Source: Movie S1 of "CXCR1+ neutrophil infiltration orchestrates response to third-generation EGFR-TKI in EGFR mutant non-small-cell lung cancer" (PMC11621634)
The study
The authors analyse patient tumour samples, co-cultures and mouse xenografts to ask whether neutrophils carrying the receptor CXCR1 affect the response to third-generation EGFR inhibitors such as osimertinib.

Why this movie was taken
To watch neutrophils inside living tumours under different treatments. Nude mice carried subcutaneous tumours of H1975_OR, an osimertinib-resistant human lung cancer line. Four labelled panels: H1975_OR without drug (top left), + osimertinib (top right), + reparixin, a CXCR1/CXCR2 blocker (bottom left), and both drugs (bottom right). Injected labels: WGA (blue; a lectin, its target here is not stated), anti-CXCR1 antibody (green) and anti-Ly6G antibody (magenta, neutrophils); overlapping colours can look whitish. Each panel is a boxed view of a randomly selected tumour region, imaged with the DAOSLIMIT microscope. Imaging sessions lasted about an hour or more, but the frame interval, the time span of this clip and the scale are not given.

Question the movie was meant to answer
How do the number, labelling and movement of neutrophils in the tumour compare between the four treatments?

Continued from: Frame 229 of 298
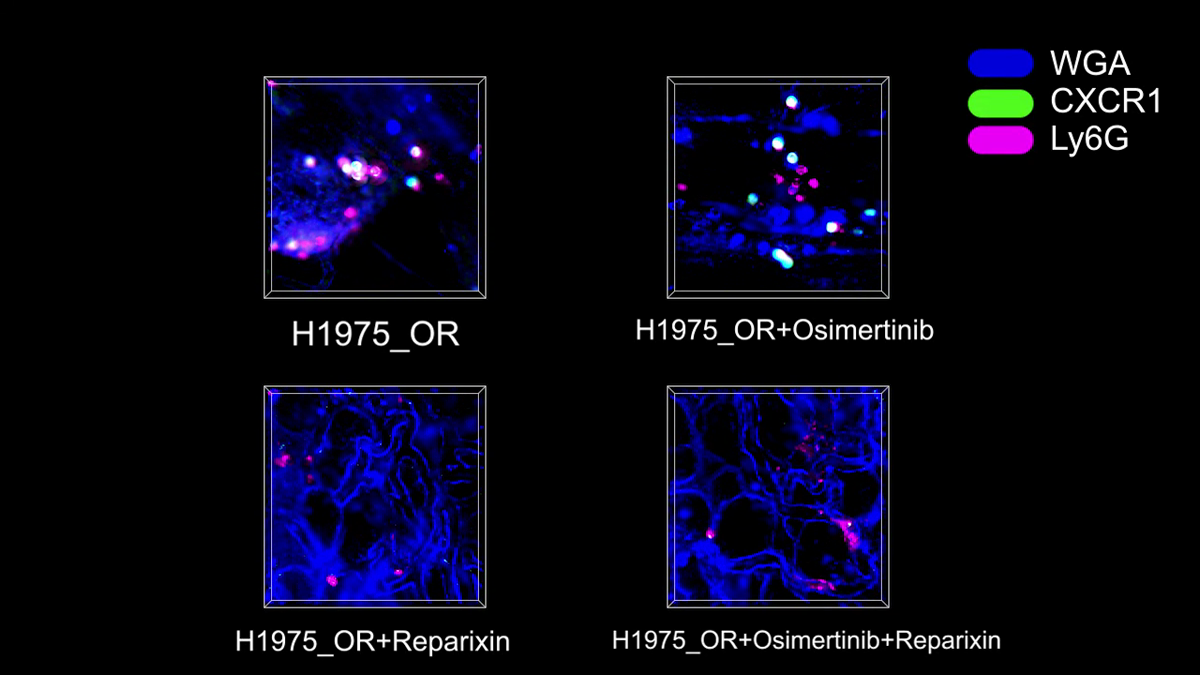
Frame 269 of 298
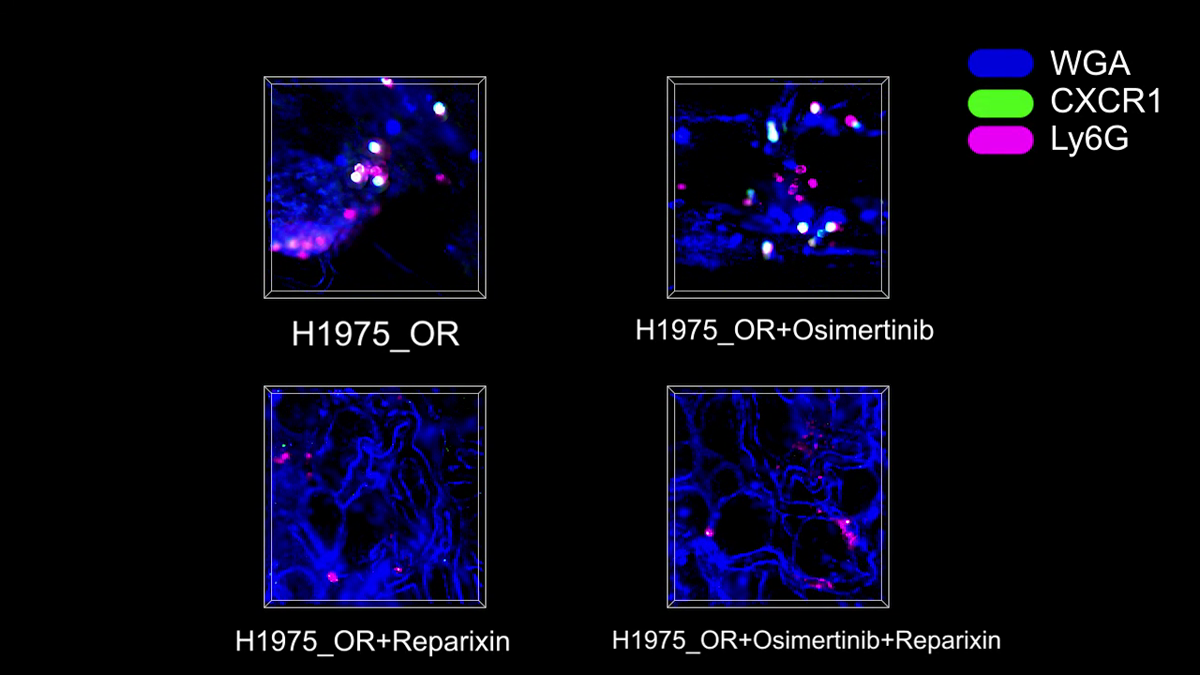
Neutrophils complete another assembly and release at the untreated tumour's central cluster. Double-positive cells pack into a compact clump, open into a row and dwindle to a few ring-labelled cells, then new double-positive cells appear above and beside them. The ring-labelled cell that has anchored every round still shows strong Ly6G but has now lost most of its CXCR1 signal, while new arrivals remain bright; receptor loss after settling or bleaching of a long-exposed cell could explain this. The rim cell and the lower cluster largely hold, so the cycling is local, consistent with a lasting capture site.

Under osimertinib, the double-positive cell that seemed to crawl to the WGA-labelled band and stop stays there while its neighbours turn over, which fits crawling followed by adhesion. The second traveller, now bright and elongated and perhaps two cells, continues along the lower level toward the far field edge and is gone by frame 247. The CXCR1-low group is unmoved.

With reparixin, double-positive cells appear singly and leave. With both drugs, visits become more frequent, sometimes two at once and repeatedly near the upper Ly6G patch, then stop. Supply therefore fluctuates in blocked tumours too, but visitors still do not build up into a cluster.

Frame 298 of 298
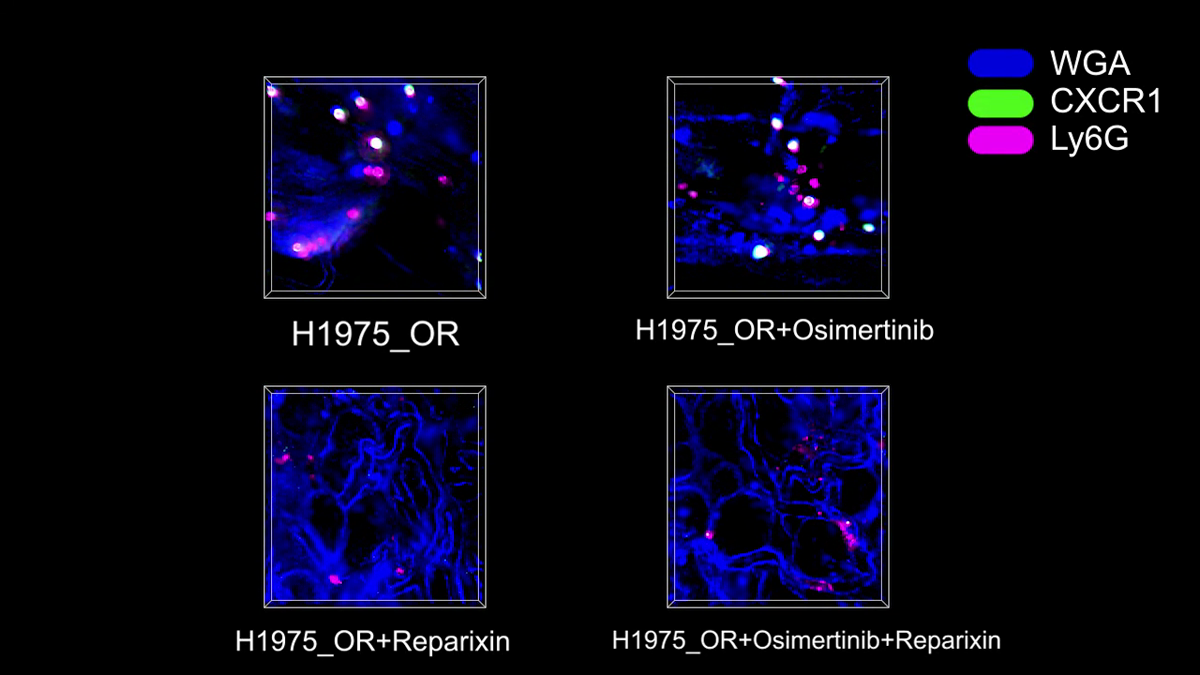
Neutrophils at the untreated tumour's central site assemble and release once more. Double-positive cells string out above it, and at frame 291 a group gathers whose WGA, CXCR1 and Ly6G signals are separated, probably cells still moving between channel captures. They leave mainly two Ly6G-positive, CXCR1-poor cells below one bright double-positive cell. Those two lie where the ring-labelled anchor and its neighbour have been, so they are probably the same lodged cells with their CXCR1 signal faded. The lower cluster keeps its Ly6G signal, and the rim cell, which has crept slowly, is now nearly a diameter from its starting place.

Under osimertinib, a double-positive cell appears progressively farther down the flank of the persistent CXCR1-low group, slows to less than half a diameter per step beside it, then lies about two diameters farther on or is replaced. The cell parked on the WGA-labelled band holds until the last step, when it has either moved about one diameter or been replaced.

With reparixin, one CXCR1-labelled visitor and then Ly6G-positive, CXCR1-poor ones appear briefly. With both drugs, a double-positive cell stays near the brighter patch for two time points, then goes. Overall, the blocked fields show fewer CXCR1-labelled neutrophils and no rosettes, but retain traffic; single regions with different vessels cannot establish reparixin as the cause.

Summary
Neutrophils occupy these tumours as two overlapping populations: lodged cells and cells delivered and removed repeatedly, probably through vessels. In the untreated tumour, mostly double-positive (CXCR1/Ly6G) cells turn over from frame 5 and gather around one anchored cell. The group tightens by frame 77, comes apart by 115, reassembles by 153, and repeats this through 298, consistent with local adhesion or a vessel narrowing. A Ly6G-positive, CXCR1-poor rim cell is present throughout and creeps nearly a diameter. Another such cell crosses tissue from the field edge to the central cluster (131 to 197), the clearest crawling. Under osimertinib, CXCR1-high cells move around a persistent CXCR1-low group that thins slightly, and some probably crawl (195 to 246). With reparixin, alone or combined, mostly CXCR1-poor cells persist while CXCR1-labelled visitors come and go, with only brief retention (111, 191, 285). Each of about 54 recorded time points is held for four or six frames and real time is unknown, so I cannot give speeds.

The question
The movie answers partly. Mobile CXCR1-labelled objects average about seven per time point in the untreated and osimertinib fields, counting touching cells as one, and about one in each reparixin field (none to four). Osimertinib alone does not obviously lower number or exchange, and adding it to reparixin makes no clear difference. Motility persists with reparixin: one cell creeps by 229, and stepwise movement appears with both drugs by 153. No rosettes form there. The pattern fits CXCR1/CXCR2 blockade reducing supply or retention; in injured mouse liver reparixin reduced neutrophil influx and displacement (PMC5770890). But visitors in the reparixin fields keep to a few narrow tracks beside WGA-lined, possibly fatty structures that the other fields lack, and the companion PC9_OR movie has the same mismatch. Single fields and unverified antibody delivery therefore cannot establish cause. Tumour response is not shown.

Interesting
Lodged neutrophils lose CXCR1 signal while keeping most Ly6G, and new arrivals stay bright: the untreated anchor cell loses over 90% of its displayed CXCR1 signal by frame 298, and a reparixin edge cell loses nearly all by 135. I am confident of the fading, not its cause. Receptor internalisation or shedding is possible, but bleaching of continuously exposed cells is at least as likely. Re-inject antibody late, vary light exposure, and compare surface with total CXCR1.

Neutrophils repeatedly assemble and release at one untreated site (77, 115, 153, 191, 269). I am confident about the recurrence, not the mechanism. Imaging flow with a plasma dye, then blocking integrins or LTB4 signalling, would separate vessel narrowing, adhesion and mutual recruitment.

Visitors in reparixin fields often show CXCR1 and Ly6G side by side, with a similar direction and spacing at a given place (89, 107, 213, 263) but different directions elsewhere. Single neutrophils carried along vessels between channel captures explain this well. Confidence is moderate to high; simultaneous two-colour capture with an endothelial marker would test it, and a known delay would turn the spacing into a speed.

